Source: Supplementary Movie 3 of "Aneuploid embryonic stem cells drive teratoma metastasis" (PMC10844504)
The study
The authors compare mouse ESC lines carrying one or two extra chromosomes (trisomies, "Ts") with the normal diploid line they came from. They inject the cells into immunodeficient mice, follow the resulting teratomas, and study differentiation and protein-stress pathways.

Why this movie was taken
It belongs to a check of chromosomal instability in the cells used for injection. It shows live Ts8+15 mouse ESCs (double trisomy, chromosomes 8 and 15), with no drug treatment mentioned, grown on a Matrigel-treated glass-base dish. Red is H2B-mCherry, a tagged histone that labels the chromosomes. Single panel, fluorescence time-lapse (Zeiss Cell Discoverer 7). The methods give one image every 3 min for this line, in recordings of 20–24 h; this file has 42 frames and no clock in the frames shown, so the exact time span is not confirmed. Scale bar 5 µm.

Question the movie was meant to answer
How do the chromosomes of these cells behave during division, and are they separated normally or with errors?

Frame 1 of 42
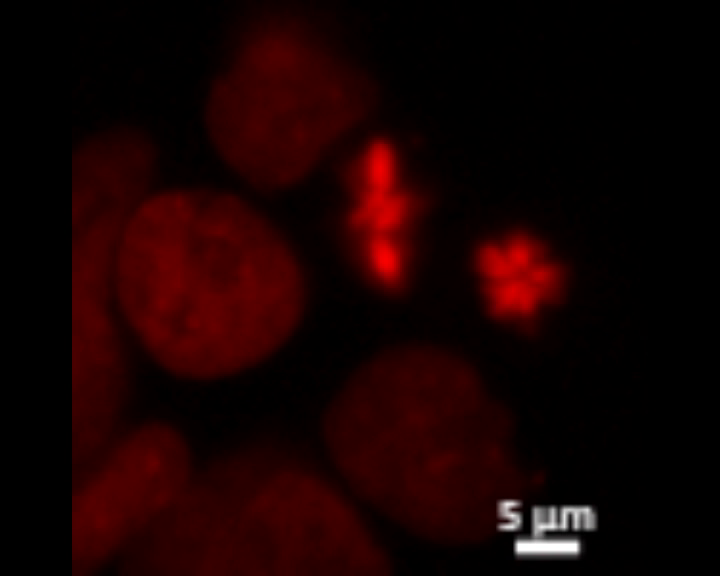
These mouse embryonic stem cells cycle rapidly and carry 42 chromosomes if the karyotype is intact, the normal 40 plus an extra 8 and an extra 15. H2B-mCherry sits in their nucleosomes, so it reports chromatin position and compaction, while the spindle, kinetochores and membranes stay unseen. In a normal division, condensed chromosomes attach to microtubules from both poles and gather at the spindle equator. The spindle checkpoint holds back anaphase until kinetochores are attached; separase then cuts cohesin and sister chromatids part. The movie asks whether cells with two extra chromosomes manage this cleanly, or leave lagging chromosomes, bridges or micronuclei.

Most cells here are in interphase, their nuclei about 14 µm across, with dim, spread-out chromatin and darker areas that are probably nucleoli. Two cells have bright, condensed chromosomes. One holds a plate about 11 µm long, seen edge-on, consistent with late prometaphase or metaphase; chromatin bulges from its middle, so alignment may be incomplete, though chromosome arms projecting from the plate could look the same. The other is a lobed rosette about 7 µm wide, perhaps chromosomes viewed along the spindle axis, or one daughter set whose partner lies out of focus. Neither shows a segregation error yet.

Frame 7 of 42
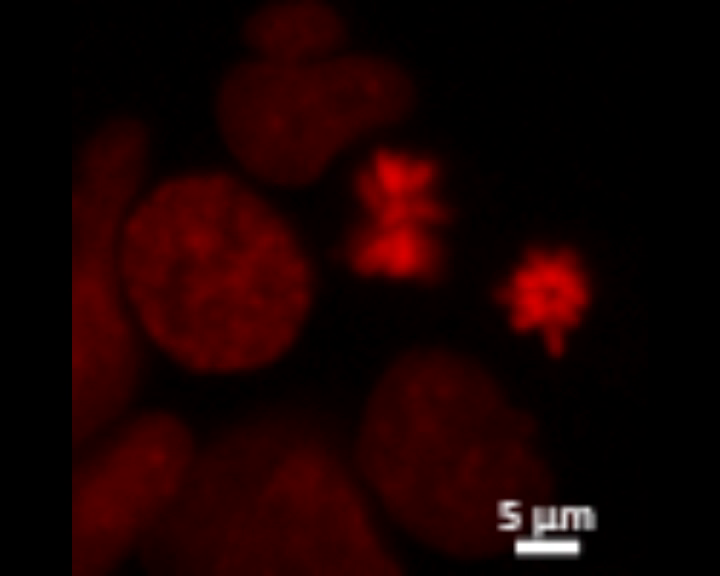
Both dividing cells stay in mitosis, probably held before anaphase by the spindle checkpoint. The first keeps a coherent plate while it swings repeatedly, by tens of degrees between frames and in both directions. The spindle probably turns with it, pulled by cortical dynein on astral microtubules, though a loosely attached, rounded cell could also roll. By frame 7 the plate looks broader and splayed at its ends: either it has tilted, or sister chromatids are just starting to part.

The second cell's chromosomes now form a ring with outward arms and an open centre, as expected looking down the spindle axis. Their lasting condensation makes the earlier idea of a daughter set less likely. A small separate spot beside them in frame 3 and a projecting arm in frames 4 and 7 may be poorly aligned chromosomes, but not yet a segregation error.

The large neighbouring nucleus turns granular as its nucleolus-like dark areas fade, suggesting chromosome condensation in early prophase.

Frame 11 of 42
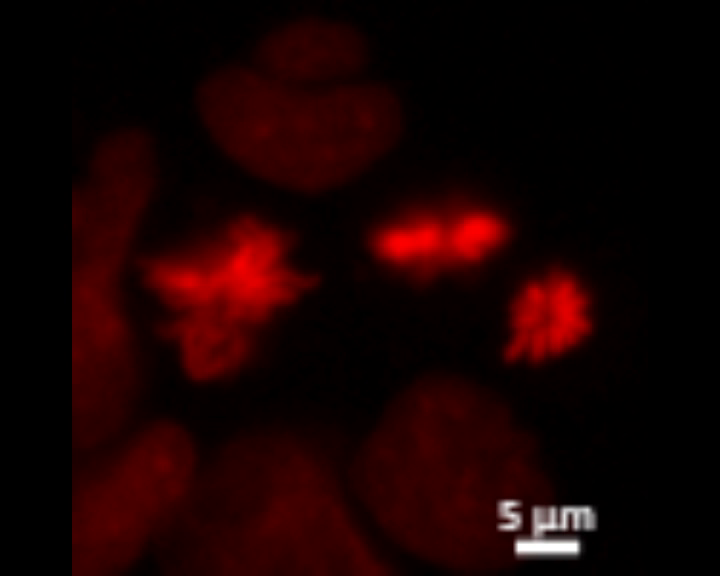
The large neighbouring cell has entered prometaphase, which confirms the suspected prophase. Its chromatin still fills a smooth, round nucleus in frame 8. By frame 9, thread-like chromosomes break that outline and one strand strays well outside it, so the nuclear envelope, itself unlabelled, has probably just broken down. Microtubules can then reach the kinetochores, and the chromosomes draw into a rosette, then a denser mass with several arms. Such a shape is normal during early capture; extra spindle poles could also produce it, but it is too soon to tell.

The first cell has not begun anaphase: its chromosomes return to one narrow plate, so the splaying in frame 7 was tilt. The plate keeps swinging, and the gap that appears lies along its length, as expected from a ring of chromosomes around a hollow, microtubule-filled centre cut edge-on.

The second cell also stays condensed. Its projecting arm is no longer distinct in frame 11, through late alignment or tilting. No segregation error is visible yet.

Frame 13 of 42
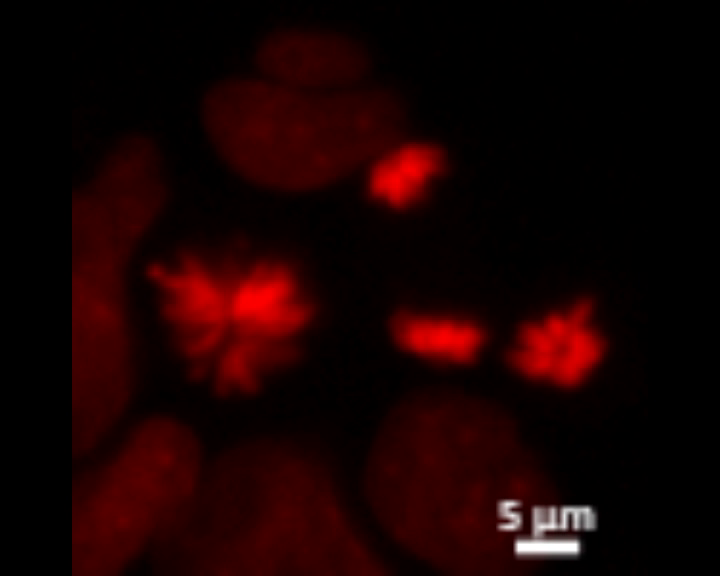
The first cell passes the spindle checkpoint and enters anaphase: separase has presumably cut cohesin, letting sister chromatids part. Its single plate in frame 11 becomes two facing sets about 4-5 µm apart in frame 12 and about 13 µm apart in frame 13. They part at right angles to the plate, as a bipolar spindle would pull them. Kinetochore fibres shortening and the spindle lengthening probably both contribute. Faint chromatin between the sets in frame 12, probably trailing arms, is gone by frame 13, with no bridge or lagging chromosome visible in this plane. A small spot in frame 12 lies on the poleward side of one set, so it is not a midzone laggard; it then merges or leaves focus. Equal chromosome counts cannot be judged.

The second cell remains condensed, with an arm again projecting, so the arm's earlier disappearance did not establish alignment.

In the third cell, chromosome arms now radiate around narrow clefts in roughly three lobes. This could be a prometaphase rosette or a multipolar spindle; anaphase would tell.

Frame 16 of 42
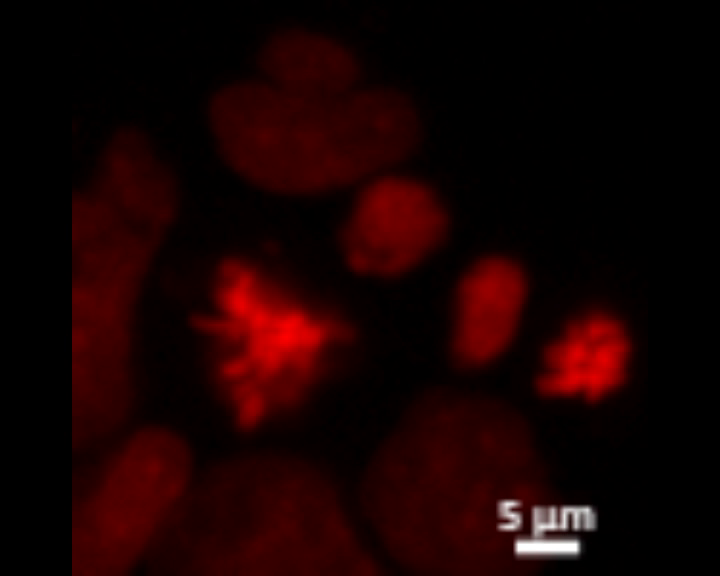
The first cell is leaving mitosis: its daughters' chromatin decondenses and their nuclei swell. With Cdk1 activity falling and phosphatases reversing mitotic phosphorylation, envelopes probably reform and import resumes, although neither is labelled. The two compact sets dim as they expand into smooth nuclei, one about 7-8 µm across, the other still elongated. Their separation falls from about 13 to 10 µm and the elongated set swings round, probably as the daughters respread after cytokinesis. No bridge or micronucleus is visible in this plane, so this division still looks orderly, though an uneven chromosome split could go unseen.

The third cell's chromosomes gather into a Y-like mass with three main arms, strengthening the case for a tripolar spindle over an ordinary rosette. A faint spot between two arms may be an uncongressed chromosome near a pole. A tilted, unfinished bipolar plate remains possible until anaphase.

The second cell stays condensed, its projections changing, consistent with a continued checkpoint hold.

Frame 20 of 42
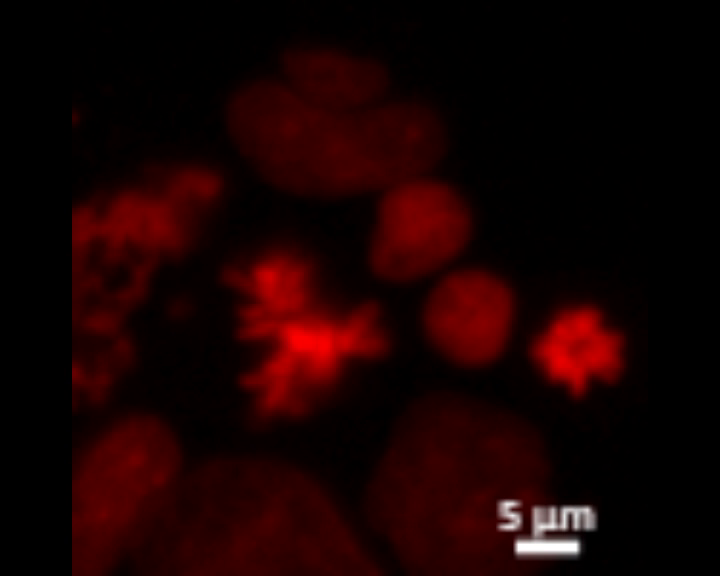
The third cell stays in mitosis with its chromosomes in three arms that meet at a centre. The arms flex and splay but never flatten into one plate, which further favours a tripolar spindle: each arm would be the plate between two poles, with the poles lying in the gaps. Sister chromatids have not separated, so the checkpoint probably still holds. The faint outlying spot fades by frame 18, either by congressing or leaving focus.

A fourth cell, at the field's edge, enters mitosis. Its chromatin turns mottled by frame 18 and thread-like in frame 19, then in frame 20 spills past the old nuclear outline, so the envelope has probably just broken down. Its chromatin spans at least 18 µm, suggesting a high chromosome content, or two overlapping nuclei. A faint spot beside it may be an outlying chromosome.

The second cell again shows an open-centred ring with outward arms, still before anaphase. The first cell's daughters continue into interphase, the elongated nucleus rounding to about 7 µm.

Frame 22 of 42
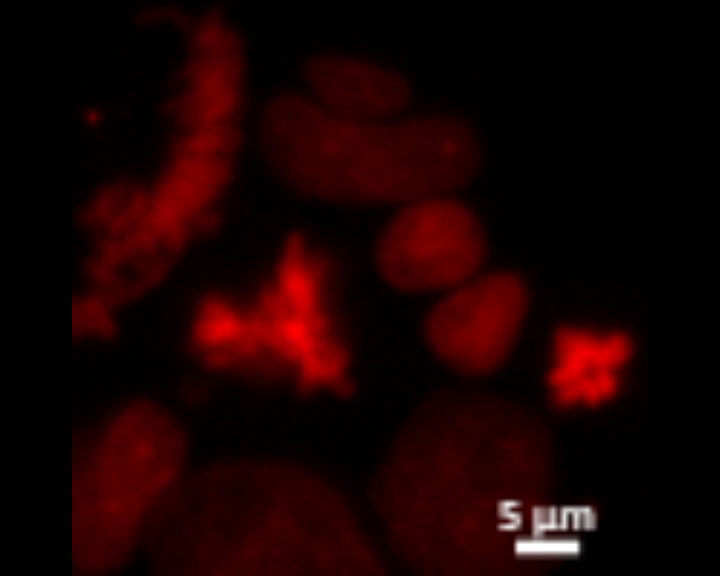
The fourth cell is gathering its chromosomes at a very large spindle. Blocky strands in frame 21 become, by frame 22, a curved band roughly 25 µm long, more than twice the first cell's plate, and it forks at its lower end. That much chromatin points to a polyploid cell, or a fused or undivided one, and the fork raises the possibility of extra poles, although congression is unfinished. A strand curls off one end, and a separate spot lies several micrometres away on the concave side, perhaps an uncaptured chromosome or a micronucleus. Nearby nuclei shift away, probably pushed as this cell rounds up.

The third cell keeps three arms while the whole figure turns, as expected if its tripolar spindle rotates intact; there is still no anaphase. A small spot between it and the fourth cell sharpens in frame 21 and fades again, so focus explains its visibility, and its owner is unclear.

The second cell extends an arm in frame 21 and loses it in frame 22, still before anaphase.

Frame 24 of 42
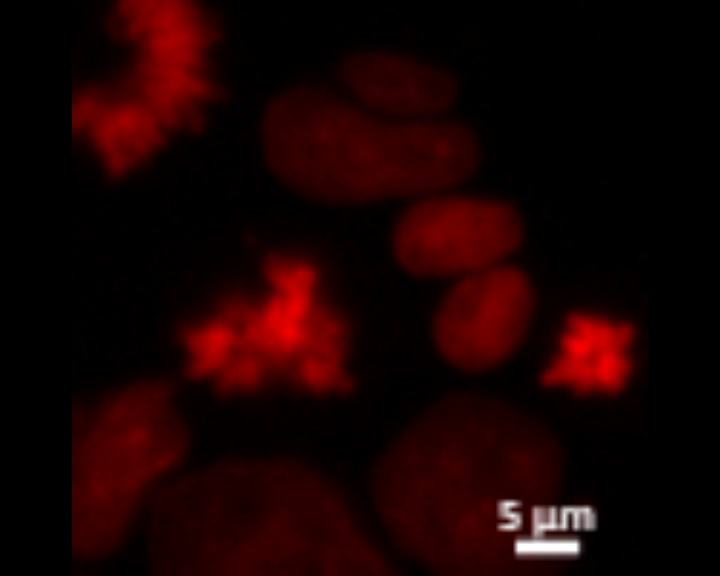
The fourth cell is still congressing its chromosomes, and its long band is becoming a thick, bent figure whose spindle geometry cannot yet be told. By frame 23 the band contracts into thicker stretches that meet at angles, with arms projecting at the bends; by frame 24 the visible part is a C-like curve, its arms pointing outward. Separate plates held between different pairs of poles could produce this, and a polyploid cell with surplus centrosomes might well build them. One large ring of chromosomes around a single bipolar spindle, seen obliquely, would look the same, as would a plate that buckles while the cell rounds up. The figure shifts by several micrometres and partly leaves view, so the fate of its separate spot is unknown.

The third cell's upper arm shows two prongs in frame 23 but rejoins in frame 24, so this was flexing or tilt, not sister separation. Its lower side broadens into further lobes, so more than three poles cannot be excluded.

The second cell remains condensed with an arm projecting again; no cell enters anaphase.

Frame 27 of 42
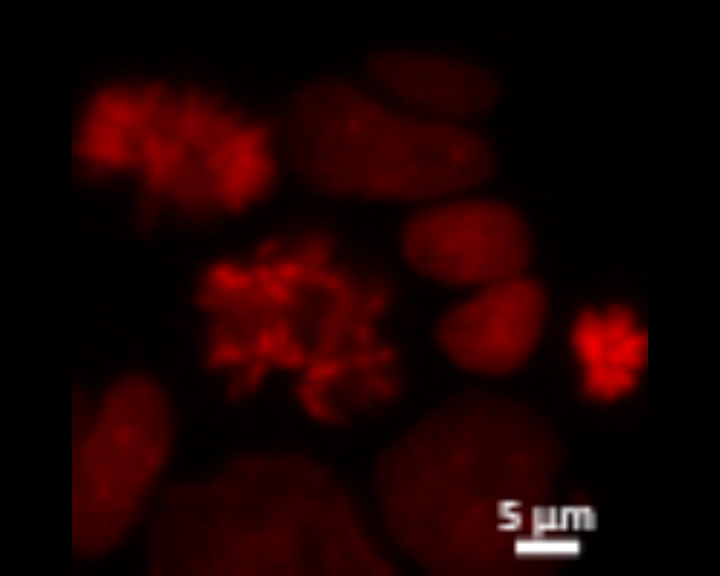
The third cell enters anaphase on what looks like a tripolar spindle, the first clear segregation error here. Its Y-shaped mass persists through frame 26, with the left arm paired into two parallel blocks. By frame 27 the arms have split lengthwise into thinner groups that move into the gaps between them, where the poles were expected. Neighbouring half-arms would form three sets, two already about 6 µm apart, although chromatin still links them. Envelope breakdown to anaphase took about 18 frames, roughly 54 min at 3 min per frame; single bipolar divisions in the paper's Ts11 and Ts6 movies took about 8-10 frames. In human cancer cells multipolar mitoses are also slow, and most still carry Mad2 on some chromosomes in anaphase or telophase, so they slip the checkpoint without fully satisfying it (PMC2289843); whether that happened here is unseen. A chromatin body about 1 µm wide lies in one gap in frames 25-26, some 9 µm from the figure's centre, perhaps a pole-stranded chromosome; by frame 27 neither it nor a fainter spot in another gap is distinct.

The fourth cell's chromatin opens into a ring, then tilts into a band about 15 µm long with a trailing strand. The bent segments were therefore more likely parts of one large ring around a bipolar spindle than separate plates.

The second cell remains condensed.

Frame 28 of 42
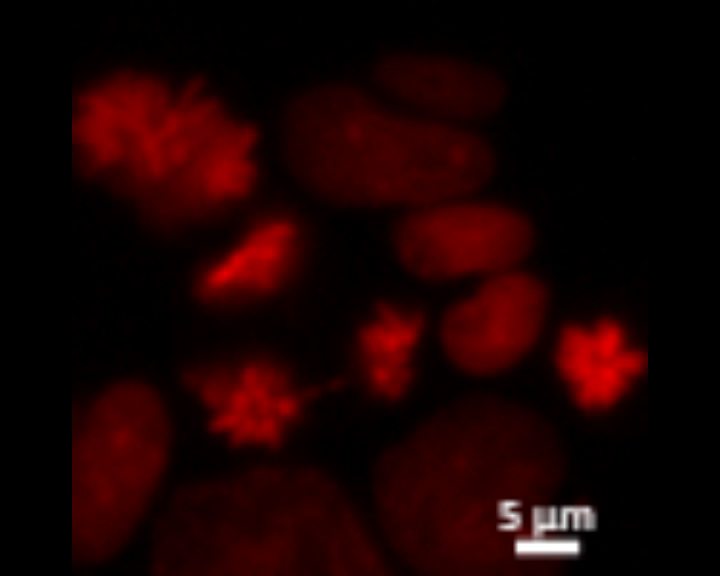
The third cell completes its three-way separation, confirming the tripolar reading: the half-arms still linked in frame 27 have become three compact chromosome sets, their centres about 12-13 µm apart. One frame covers most of this movement, much as in the first cell's anaphase, so the spindle pulls efficiently once cohesin is cut. The fault probably lies in its geometry, with an extra pole from surplus centrosomes or pole splitting, neither of which is labelled.

The split looks uneven: the right-hand set carries only about a quarter of the in-plane H2B signal, and the other two share the rest almost equally. Part of it may lie out of focus, but with each chromosome's two chromatids shared among three sets, unequal sets are expected.

A thin, beaded chromatin strand about 4 µm long runs from the lower set straight toward the right-hand set and stays traceable across most of the gap. It is probably a bridge, or chromatid arms trailing from both sets and meeting between them; a lagging chromatid pulled by two poles would look similar.

The fourth cell's large figure broadens with many projecting arms, and the second remains a condensed rosette; neither is in anaphase.

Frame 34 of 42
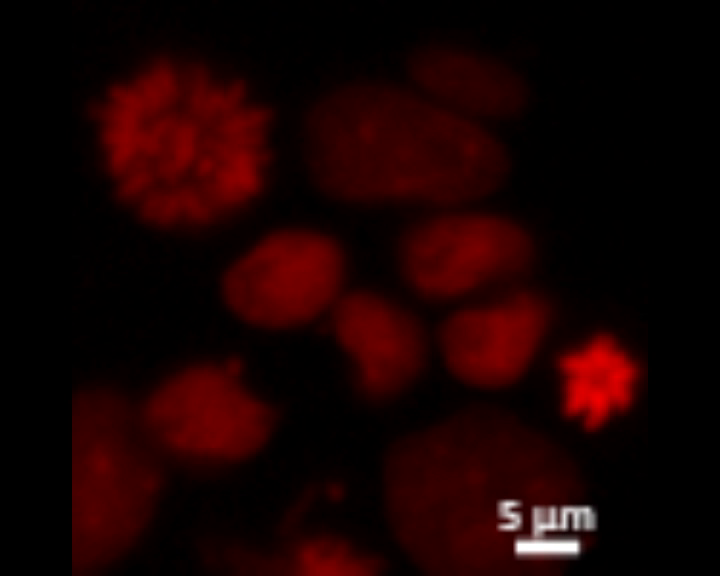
The third cell exits mitosis with three unequal nuclei: its three chromosome sets lose their arms and swell into smooth nuclei by about frame 31, and the right-hand one keeps only about 60% of the H2B signal of either neighbour. The strand parts in frame 29 into aligned stubs on the lower and right sets; a remnant drifts between them in frame 30 and then fades, as expected of a broken bridge or retracting arms.

A separate chromatin body about 1 µm wide lies beside the lower nucleus from frame 30, faint in frames 31-32 and sharp again in 33-34, a probable micronucleus. A body of similar size lay on the same side of the figure in frames 25-26, before anaphase, so this may be chromatin that never joined the spindle. The upper and right nuclei draw together while the lower moves away; whether cytokinesis made two cells or three is unseen.

The fourth cell's chromosomes form one round, radial figure about 13 µm across, as a single ring or plate would seen face-on, though its large chromatin content remains.

A fifth cell, at the lower edge, has mottled chromatin by frame 30 and reaches prometaphase around frames 32-33, leaving a strand and spot outside its main mass.

The second cell remains a rosette after 34 frames, roughly 100 min at 3 min per frame, suggesting a prolonged checkpoint arrest, perhaps from a monopolar spindle.

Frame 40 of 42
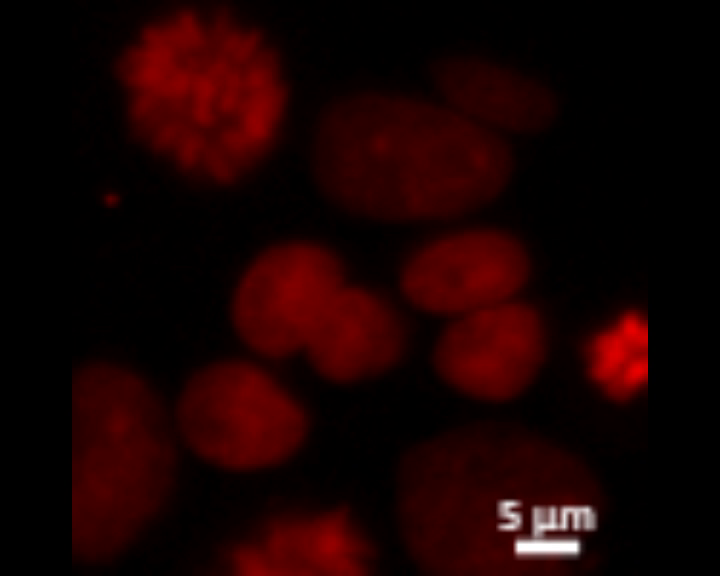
The third cell's three-way division leaves a lasting two-plus-one arrangement, possibly one binucleate and one mononucleate daughter. Its upper and right nuclei touch by frames 36-37 and stay pressed or overlapping, their centres about 6 µm apart, while the lower one remains about 10-12 µm away. In human mammary cells many tripolar divisions end in failed cytokinesis (PMC13325660). But the first cell's two daughters, from an orderly division, also settle about 6 µm apart, so closeness alone does not show a shared cytoplasm; without a membrane label, two tightly packed daughters would look the same. The probable micronucleus stands clear of the lower nucleus in frame 35, fades in frame 36 and is then lost, through focus or overlap.

The fourth cell stays before anaphase about 20 frames after envelope breakdown, near 60 min at 3 min per frame. Its broad radial figure has chromosomes throughout its middle, so alignment may be incomplete or the plate seen face-on. A chromatin spot about 1 µm wide appears at its rim in frame 36 and separates from about 7 to 11 µm off its centre, so it is not congressing; it may be an uncaptured chromosome, or a fragment from elsewhere.

The second and fifth cells remain condensed, though both are now cut by the field's edge. For the second this is about 2 h, strengthening the case for arrest.

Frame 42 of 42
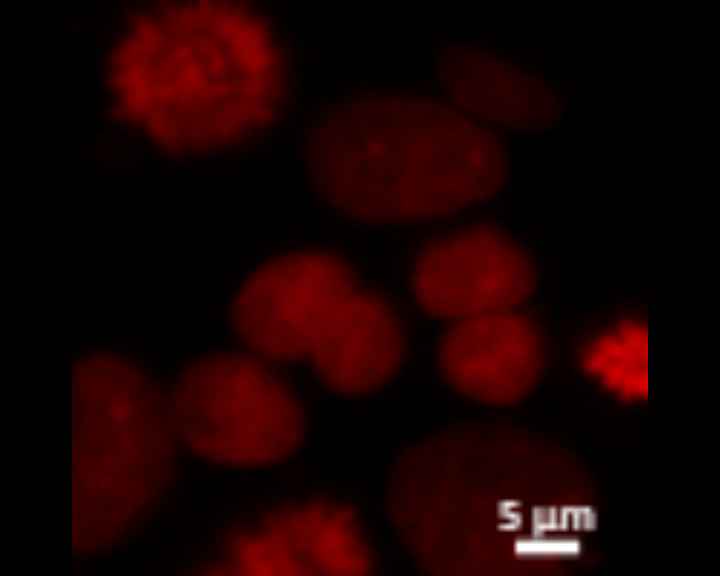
The movie ends with three cells still held before anaphase. The fourth cell's chromosomes stay condensed in a broad figure about 13 µm across, arms radiating at its rim and chromatin filling its middle, about 66 min after envelope breakdown at 3 min per frame. The third cell took about 54 min, so this is not yet clear arrest. Its outlying chromatin spot is still about 11-12 µm from its centre in frame 41, then fades by frame 42. That favours it leaving focus over congressing, but it does not move in step with this cell's chromosomes, so its owner is not settled.

The second cell's chromosomes are still condensed, with rosette-like arms on the half that remains in view, after about 2 h, the strongest sign of checkpoint arrest here. The fifth, also cut by the edge, is condensed too.

The third cell's nuclei keep their two-plus-one arrangement, while the first cell's daughters stay smooth, close together but distinct. So this movie shows one apparently orderly bipolar division and one clear tripolar error, too few to estimate an error rate or blame the trisomies.

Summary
Dividing cells condense their chromosomes, attach them to the spindle, and part sister chromatids once the checkpoint is satisfied. H2B-mCherry reports only the chromatin; spindle, centrosomes and membranes are inferred. Times assume 3 min per frame.

The first cell held a swinging metaphase plate, entered anaphase by frame 12 (about 33 min), and formed two smooth nuclei. The third broke down its nuclear envelope around frame 9 (24 min), held its chromosomes in a Y, and split them into three sets by frames 27-28 (78-81 min), linked in part by a thin strand. Envelope breakdown to anaphase took about 18 frames, against about 8-10 for single bipolar divisions in the paper's Ts11 and Ts6 movies (if taken at the same interval). Three unequal nuclei formed, with a probable micronucleus, and two of them later came together.

The second cell stayed a condensed rosette for about 2 h, the last part of it half out of view. The fourth, with unusually abundant chromatin, entered prometaphase near frame 20 (57 min) and was still before anaphase at the end (123 min); its bent band opened into a ring and then one radial figure, which argues against separate multipolar plates. The fifth entered prometaphase around frames 32-33 (93-96 min) and remained condensed.

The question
Partly answered. These Ts8+15 cells can separate chromosomes in an orderly way, but also make serious errors. Frames 11-16 show a bipolar anaphase without a visible bridge or laggard, into sets of nearly equal in-plane signal, although equal chromosome counts cannot be confirmed. Frames 22-28 show a three-armed plate resolving into three sets, a clear tripolar error; the smallest set holds only about a quarter of the in-plane H2B signal. Frames 28-30 add a strand between two sets that parts like a bridge or trailing arms, and frames 30-35 a probable micronucleus, possibly from chromatin already off the spindle in frames 25-26. The second cell's failure to reach anaphase in frames 1-42 suggests checkpoint arrest, but its outcome is unseen. With only two completed divisions, no diploid control and one focal plane, the movie cannot give an error rate or show that the trisomies cause errors.

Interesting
First, the third cell's mitotic chromatin carries about 1.6-1.7 times the in-plane H2B signal of the first cell's plate, the fourth's about 1.6 times, and the fourth's band spanned about 25 µm (frame 22). Two of the tripolar cell's nuclei in frame 42 are slightly larger than the first cell's daughters, the other smaller. Some cells may have become tetraploid or higher, gaining surplus centrosomes. In other lines, cells with doubled genomes either divide multipolarly or cluster the extra centrosomes into two poles (PMC11287020), which could explain why the third cell made three poles and the fourth perhaps two. Moderate confidence, since one focal plane and uneven reporter expression limit the measure. Test with integrated H2B signal through z-stacks, chromosome FISH and centrin labelling.

Second, the second cell's persistent rosette could reflect a monopolar spindle or unattached kinetochores. Confident of the delay, unsure of its cause; phototoxicity is possible. Image tubulin, pericentrin and Mad2, ask whether MPS1 inhibition releases it, and vary the light dose.

Third, the tripolar division's two-plus-one nuclei could mean that one cleavage furrow failed or regressed, leaving a binucleate daughter, as happens after many tripolar divisions in human mammary cells (PMC13325660). Low confidence, because the first cell's separate daughters settle just as close, about 6 µm between centres. A membrane marker with longer tracking would show cell number and daughter survival.

